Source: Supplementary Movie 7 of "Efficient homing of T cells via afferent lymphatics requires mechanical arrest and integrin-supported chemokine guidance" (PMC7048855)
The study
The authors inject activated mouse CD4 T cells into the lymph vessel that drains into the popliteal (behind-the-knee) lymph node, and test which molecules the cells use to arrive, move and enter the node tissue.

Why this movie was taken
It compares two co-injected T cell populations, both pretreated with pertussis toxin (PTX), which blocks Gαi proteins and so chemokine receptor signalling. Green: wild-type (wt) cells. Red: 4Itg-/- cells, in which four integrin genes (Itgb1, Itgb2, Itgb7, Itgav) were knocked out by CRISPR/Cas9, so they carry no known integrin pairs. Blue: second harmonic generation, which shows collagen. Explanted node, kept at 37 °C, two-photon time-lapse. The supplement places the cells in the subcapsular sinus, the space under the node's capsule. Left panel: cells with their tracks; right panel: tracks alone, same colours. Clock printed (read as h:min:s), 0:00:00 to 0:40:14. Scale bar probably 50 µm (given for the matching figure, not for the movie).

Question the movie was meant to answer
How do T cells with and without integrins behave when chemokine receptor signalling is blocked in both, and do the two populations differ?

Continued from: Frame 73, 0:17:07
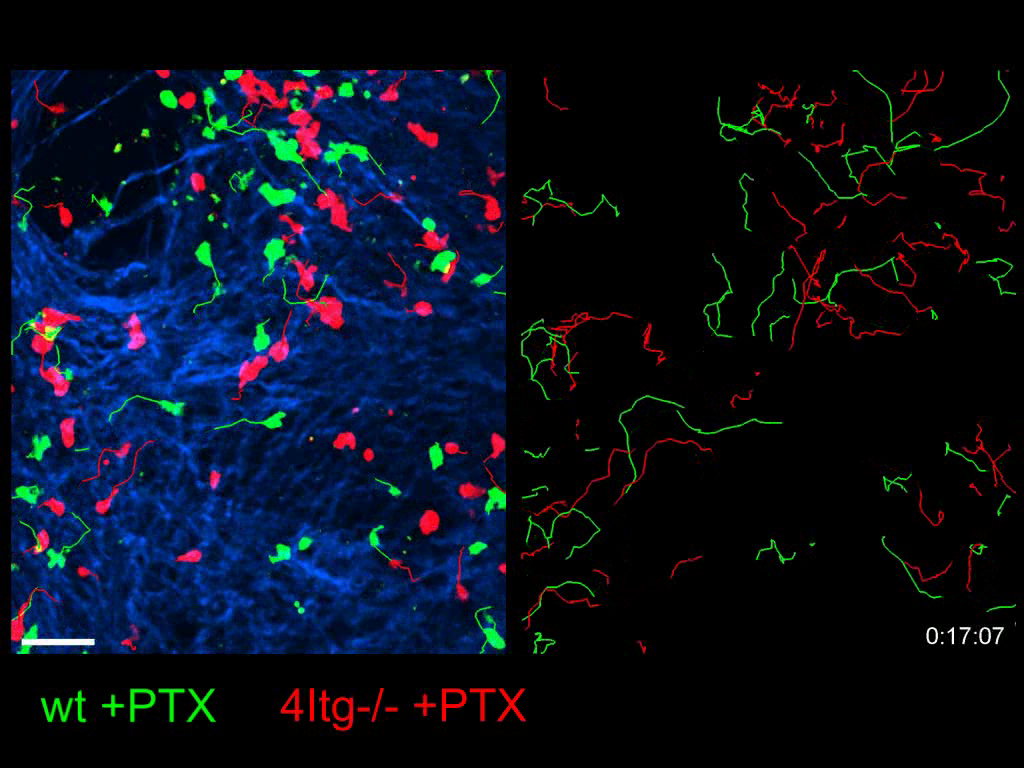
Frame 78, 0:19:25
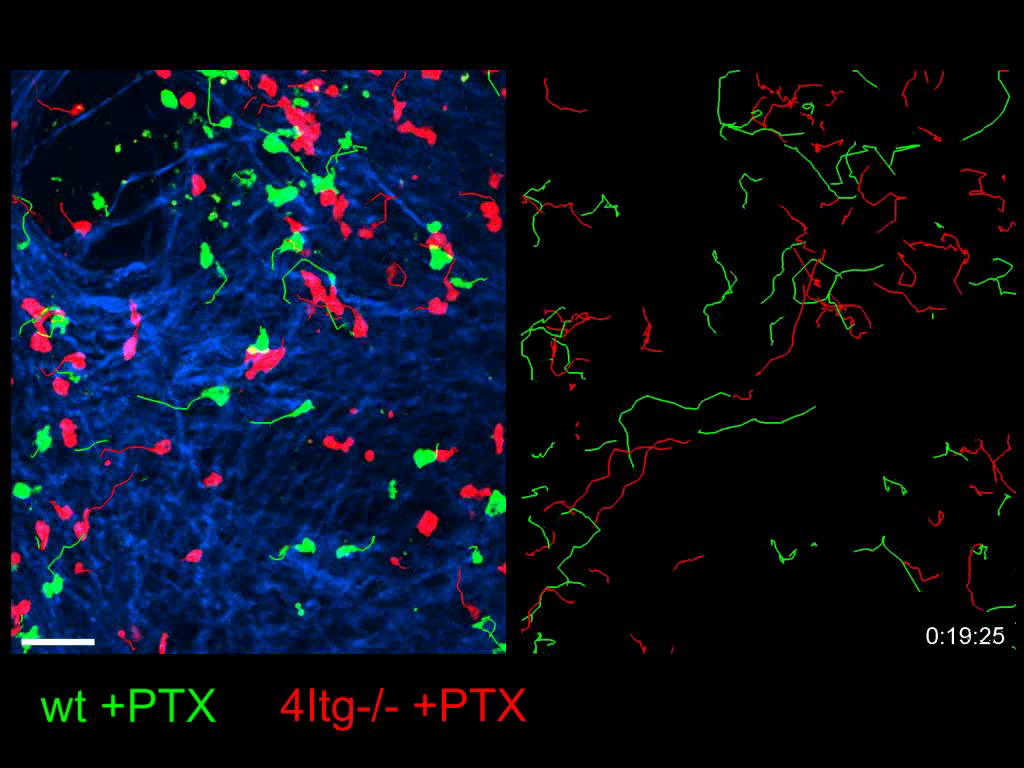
T cells of both genotypes keep crawling, and two neighbours now give a close comparison: a wild-type cell behind a broad front and a 4Itg-/- cell heading the same way below it cover about 30 and 28 µm respectively. Losing integrins need not cost a PTX-treated cell speed over a run of this length. A second wild-type cell advances about 20 µm on a nearly parallel path. Local sinus or matrix geometry might channel these three, but another knockout nearby crawls the opposite way by about 20 µm, so there is still no sign of a shared cue or of drift.

The two knockouts that met end to end now pack side by side against a nearly stationary wild-type cell. Crowding or other adhesion molecules could hold this group; where it overlaps the wild-type cell, depth is unresolved. Elsewhere a knockout cluster near the collagen draws out into two bodies joined by a thin strand, probably partly track overlay, while neighbouring knockouts stretch into one elongated mass. A wild-type cell leaves its companions for a knockout group, so mixing continues without sorting by genotype.

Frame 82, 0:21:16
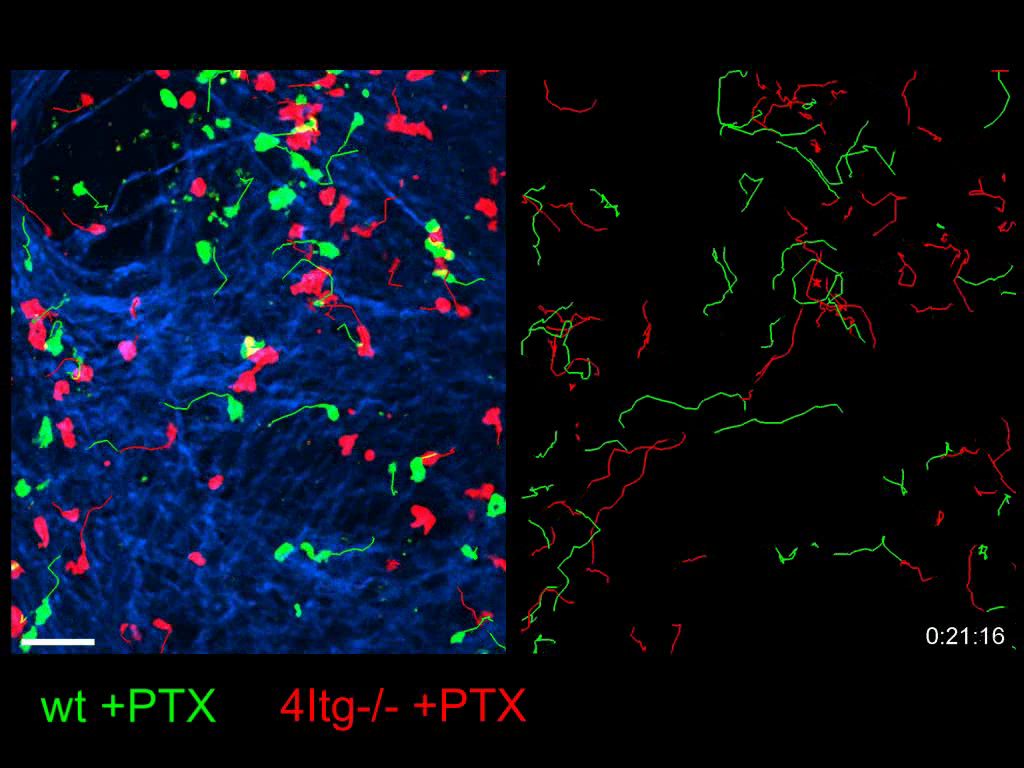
T cells of both genotypes keep crawling, but last interval's near-parallel runners lose their shared heading. The lead wild-type cell bends away while the 4Itg-/- cell below it slows and curves toward it (roughly 15 and 13 µm); the second wild-type runner covers about 20 µm before it too bends. A fixed channel steering all three now looks less likely than chance alignment of self-polarised cells.

Contacts still come apart without integrins. One knockout of the pair packed against a wild-type cell extends outward, leaving the two end to end. The two knockout bodies joined by a thin strand near the collagen separate, and one rounds up. A knockout also continues away from a mixed chain, moving about 15 µm, while a wild-type cell joins that chain.

Elsewhere a wild-type cell slips away from knockouts by about 25 µm, and another knockout runs about 26 µm, so reach still overlaps. Two wild-type cells meet end to end, perhaps by integrin adhesion, though the integrin-free pairs show that such contact does not require it.

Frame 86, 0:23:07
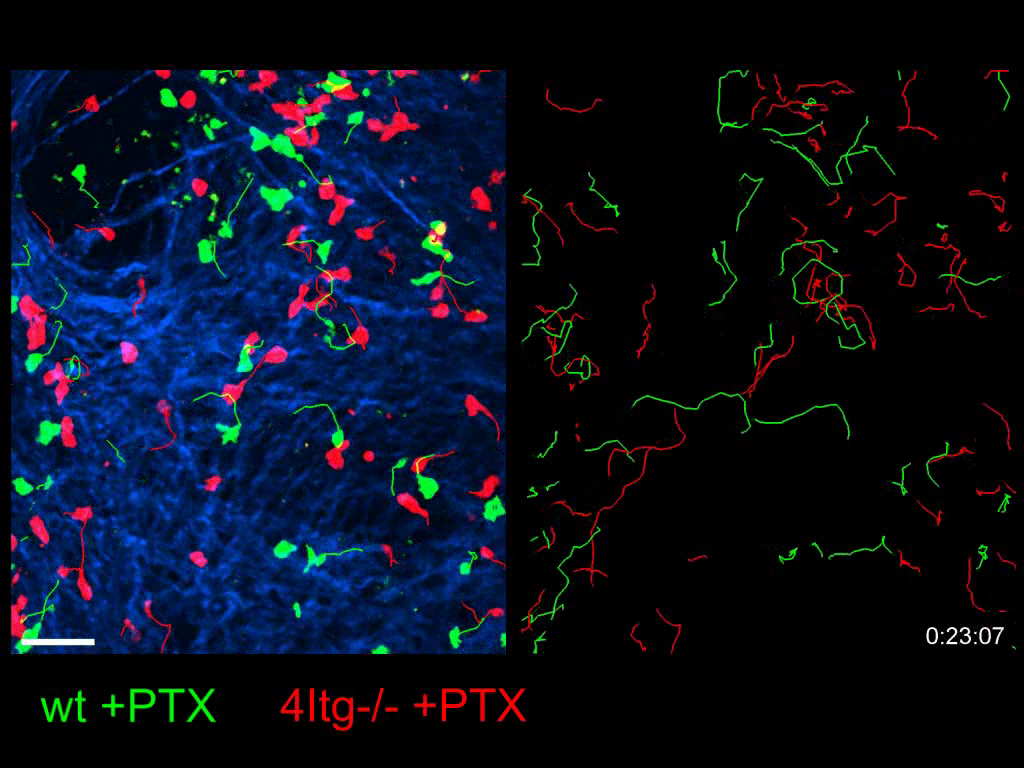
T cells of both genotypes keep crawling, and the integrin-free pair that met about six minutes ago now comes apart. The two 4Itg-/- cells move away in opposite directions until their bodies lie roughly 35 µm apart. They first draw out a narrow link, perhaps membrane held by other adhesion molecules, though the thin line that remains is probably track. Their neighbouring wild-type cell also shifts by about 10 µm, leaving a further knockout visible behind it, so the group was partly overlap in depth.

The two wild-type runners each turn sharply and cover about 17 µm. One then stalls with a branched outline, while the other meets a knockout that has itself approached by about 10 µm. The knockout that had been curving toward the first runner continues for nearly 20 µm. Another wild-type cell elongates and slides about 15 µm sideways from the mixed chain. Repolarisation and reach still overlap, with no shared heading, as expected if motility is internally driven.

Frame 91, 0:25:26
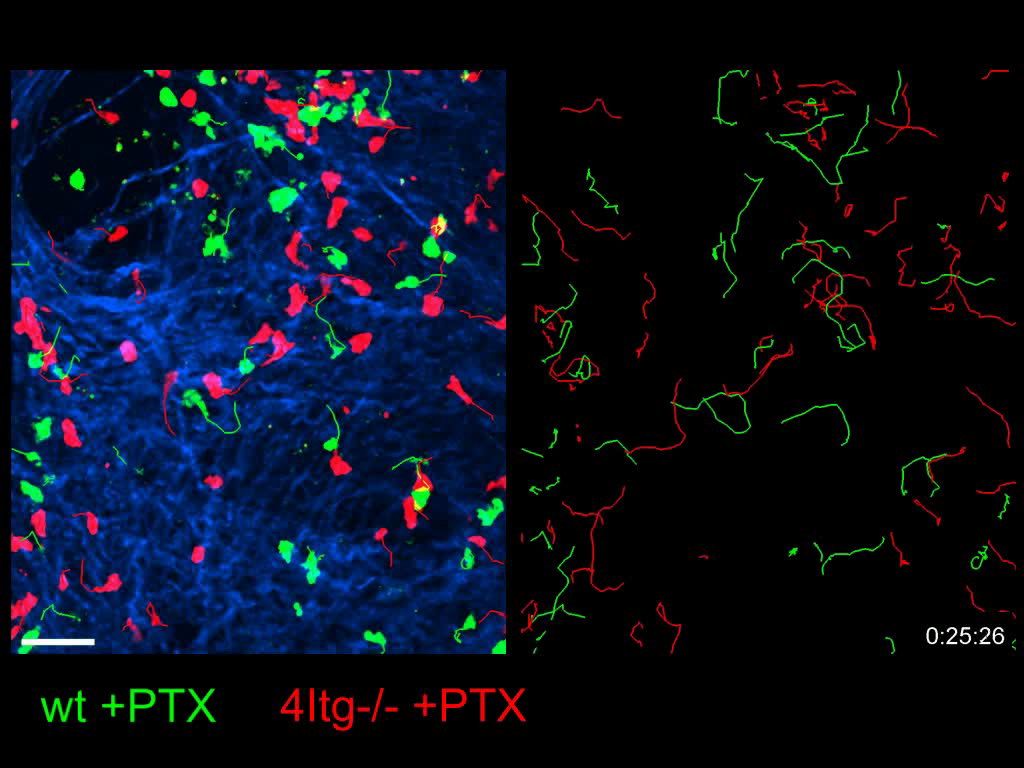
T cells of both genotypes keep crawling, and one stall proves to be a pause during repolarisation. The wild-type runner that had stopped with a branched outline puts out a new front, completes a U-turn and moves about 30 µm at a steady pace. With Gαi blocked, cells probably choose such headings by competition between their own protrusions.

Knockouts also run: one near the edge of the field draws in a second front lobe, narrows its rear and advances about 14 µm, and another turns nearly a right angle and covers about 19 µm behind a broad front. The separated 4Itg-/- pair drifts farther apart, to roughly 50 µm, and one member now presses against a different knockout.

Contact again has mixed outcomes. A wild-type cell reaches a knockout, touches it for about a minute, then draws back, whereas another wild-type cell comes to overlap two knockouts, perhaps only in depth. Two large wild-type cells hardly move. The populations still overlap.

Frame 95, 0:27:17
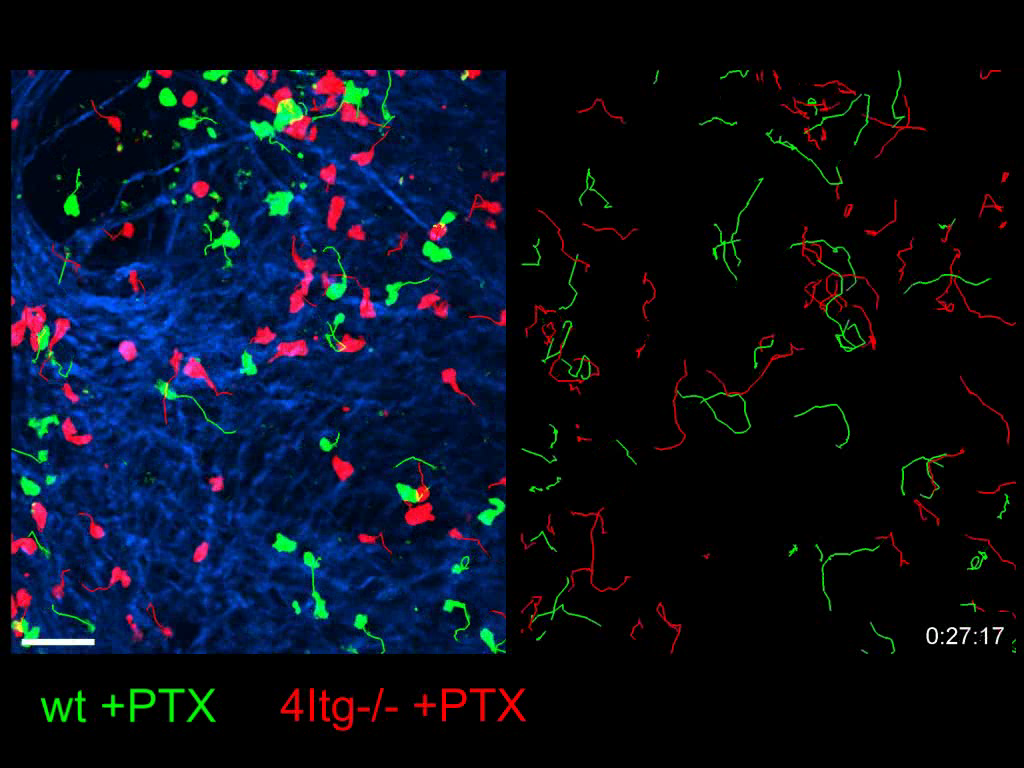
T cells of both genotypes keep crawling, but in this interval wild-type cells make the longest clear runs. Two touching wild-type cells part: one stays while the other moves off by roughly 30 µm, so shared integrins again did not hold them. A rounded wild-type cell in the collagen-poor area elongates and covers about 18 µm, so dense collagen is probably not required as a track, although finer matrix or endothelium there would be invisible.

Another wild-type cell advances about 20 µm in among several knockouts. The U-turn runner slows over its last 20 µm, and the wild-type cell that had touched a knockout backs farther away.

The fastest 4Itg-/- cells cover 16–20 µm, and one shows a broad front and drawn-out rear. Two touching knockouts separate while two others stretch end to end, so contacts still form and dissolve without integrins. Less reach could reflect weaker traction, but earlier knockout runs of 25–30 µm favour a matter of degree.

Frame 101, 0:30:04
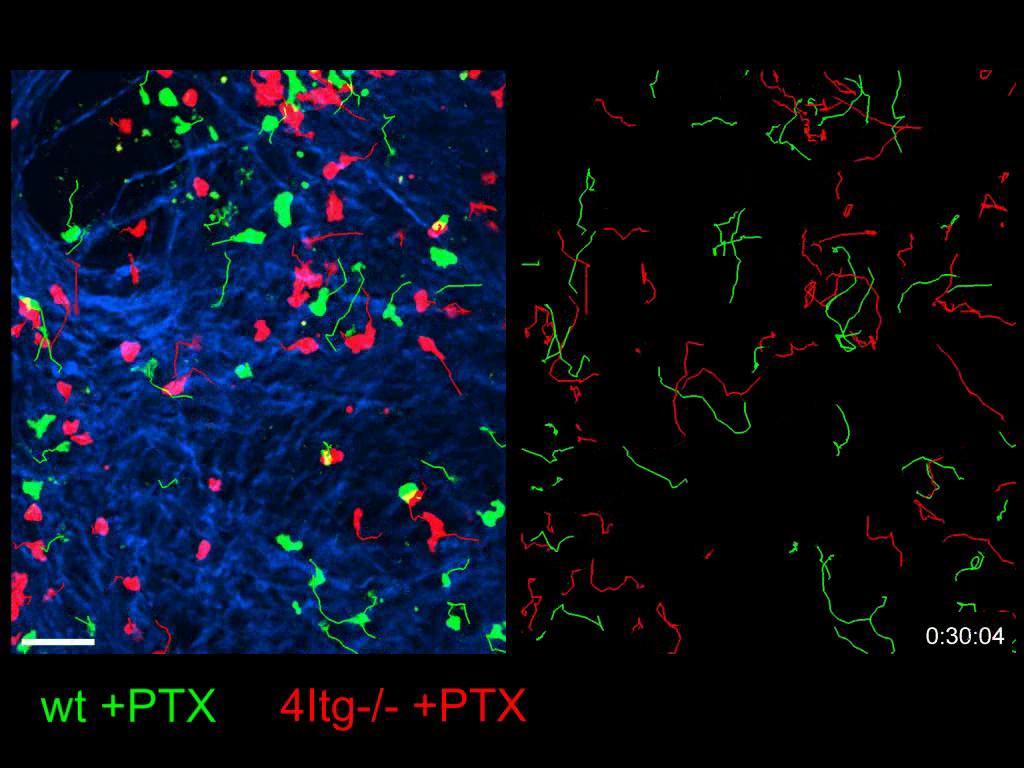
T cells of both genotypes keep crawling, and over this longer interval of nearly three minutes the 4Itg-/- cells travel almost as far as the wild-type cells. One knockout runs about 27 µm almost straight with a narrow rear. Another leaves a crowded mixed cluster, covering about 23–25 µm in roughly the same direction as a wild-type neighbour, which thins between knockouts, advances about 24 µm and then overlaps one. At about 8–10 µm per minute these knockouts are no faster than the best ones of the previous interval, but they hold a heading for minutes and come close to the best wild-type cells here, which cover 27–29 µm. Sustained traction therefore does not need integrins.

Elsewhere the wild-type U-turn runner pushes on by about 20 µm, then dims, perhaps moving deeper, while a knockout moves about 19 µm into the place it left. Following so closely need not mean guidance; their paths simply converge.

The wild-type cell in the collagen-poor area continues about 20 µm to its collagen border. Another draws out a tapered body, whereas a large wild-type cell only changes shape. One wild-type cell and a knockout converge until they overlap, so contact or depth projection remains unresolved.

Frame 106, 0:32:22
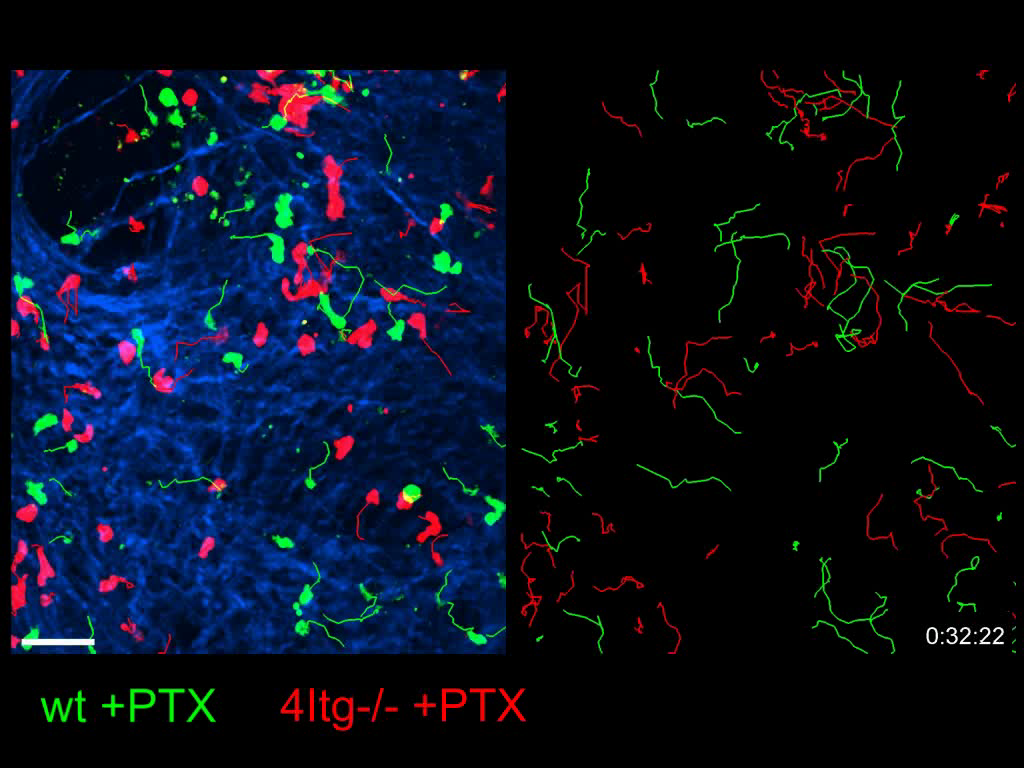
T cells of both genotypes keep crawling, and mixed meetings again resolve without capture. The wild-type cell and 4Itg-/- cell that had converged come apart: the wild-type cell covers about 25–30 µm, while the knockout shifts only 5–10 µm the other way. They therefore passed or touched briefly, perhaps at different depths. Another wild-type–knockout overlap persists nearby.

The wild-type U-turn runner becomes easier to see again as it slides about 20 µm past a rounded knockout. The knockout that had moved in behind it curls up and advances less than 10 µm, which further weakens the idea that it was following.

The wild-type cell with the tapered body pulls its rear in, turns almost a right angle and covers about 20 µm, consistent with repolarisation without Gαi. Knockouts still reach about 20 µm, but last interval's straight runner slows to about 14 µm and another lines up end to end with a stationary knockout. Integrin-free contacts and bursts continue, and the populations still overlap.

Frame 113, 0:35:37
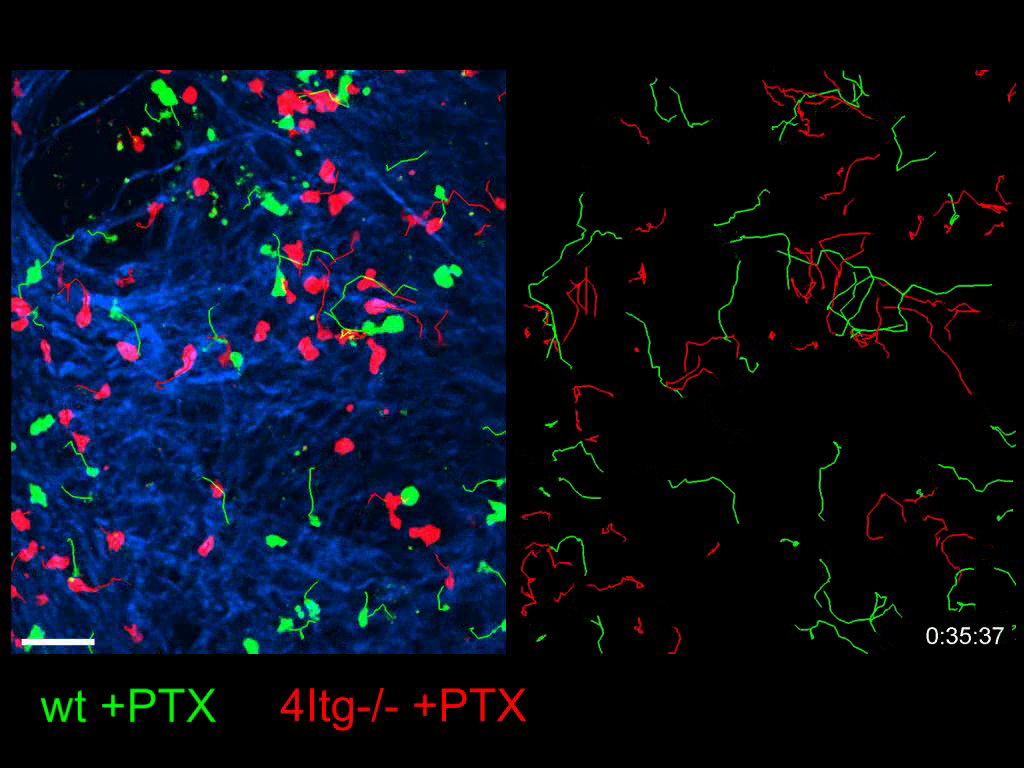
T cells of both genotypes keep crawling, and one wild-type runner now goes past a 4Itg-/- cell before joining another wild-type cell. It covers roughly 30 µm, overlapping the knockout while that cell shifts about 15 µm aside, and ends against its wild-type neighbour as one elongated mass. Integrin binding could hold the wild-type pair, but earlier pairs came apart, and depth projection is again possible.

Near dense collagen, the 4Itg-/- cell that had curled up after its slow advance straightens and runs about 25 µm with a broad front and narrow rear. Its stall was therefore a reversible pause, and repolarisation needed neither integrins nor, if PTX was complete, Gαi. Another knockout makes the longest displacement of the interval, about 31 µm in just over three minutes, while a small wild-type cell covers about 25 µm.

A stretched knockout mass separates into two bodies and a packed group loosens, while elsewhere a knockout moves in beside a rounded, nearly stationary wild-type cell and meets another knockout. Contacts still form and dissolve without integrins, and the populations overlap.

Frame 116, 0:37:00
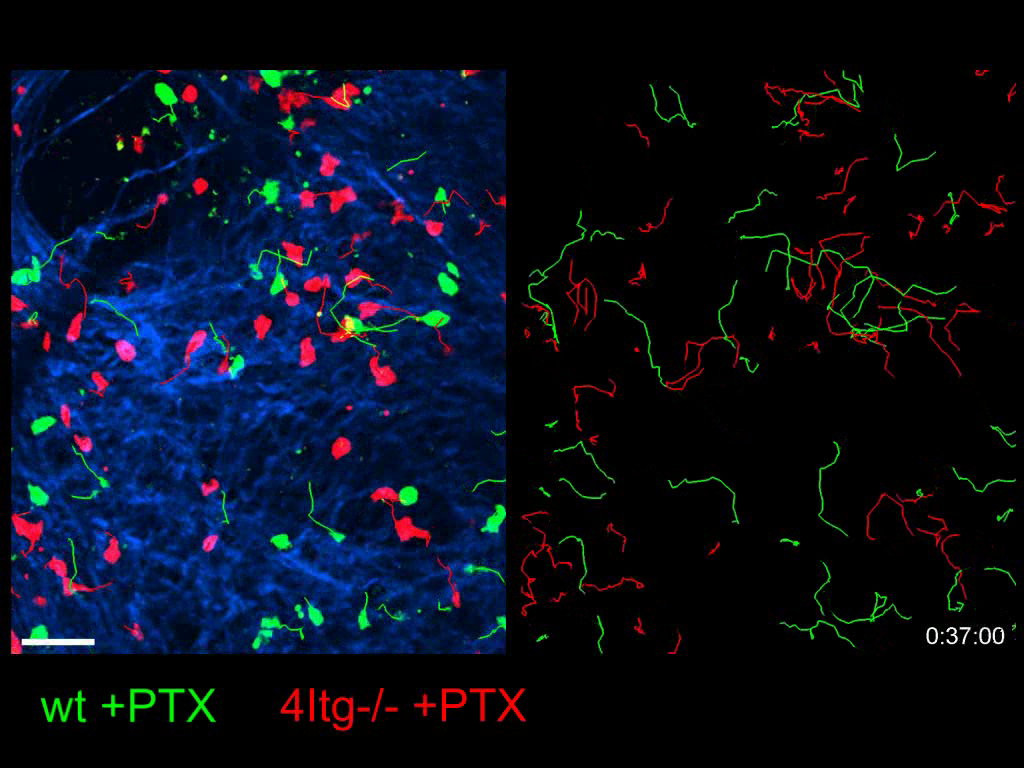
T cells of both genotypes keep crawling, and the wild-type pair that had merged into one elongated mass comes apart within about a minute and a half. The mass thins, then splits; one cell runs about 28–30 µm away from its partner, which moves about 11–15 µm the other way and comes to overlap a group of 4Itg-/- cells. The larger body is the one that leaves, and the earlier runner was the larger of the two, so it probably slid past its neighbour rather than stopping there, though identities are not certain. Any integrin bond was again too weak or brief to hold them.

Near the dense collagen, a wild-type cell's track continues for about 15 µm while its body fades from view. The whole field dims slightly at the same moment, but this cell fades far more, so it has probably changed depth, although without a depth view this does not show that it entered the node tissue. A neighbour of the upper knockouts makes a sharp turn, and another wild-type cell bends away for about 20 µm.

The best knockouts advance about 13 µm, while several rounded ones stay put. Wild-type cells have the longer runs here, but earlier knockout bursts matched them.

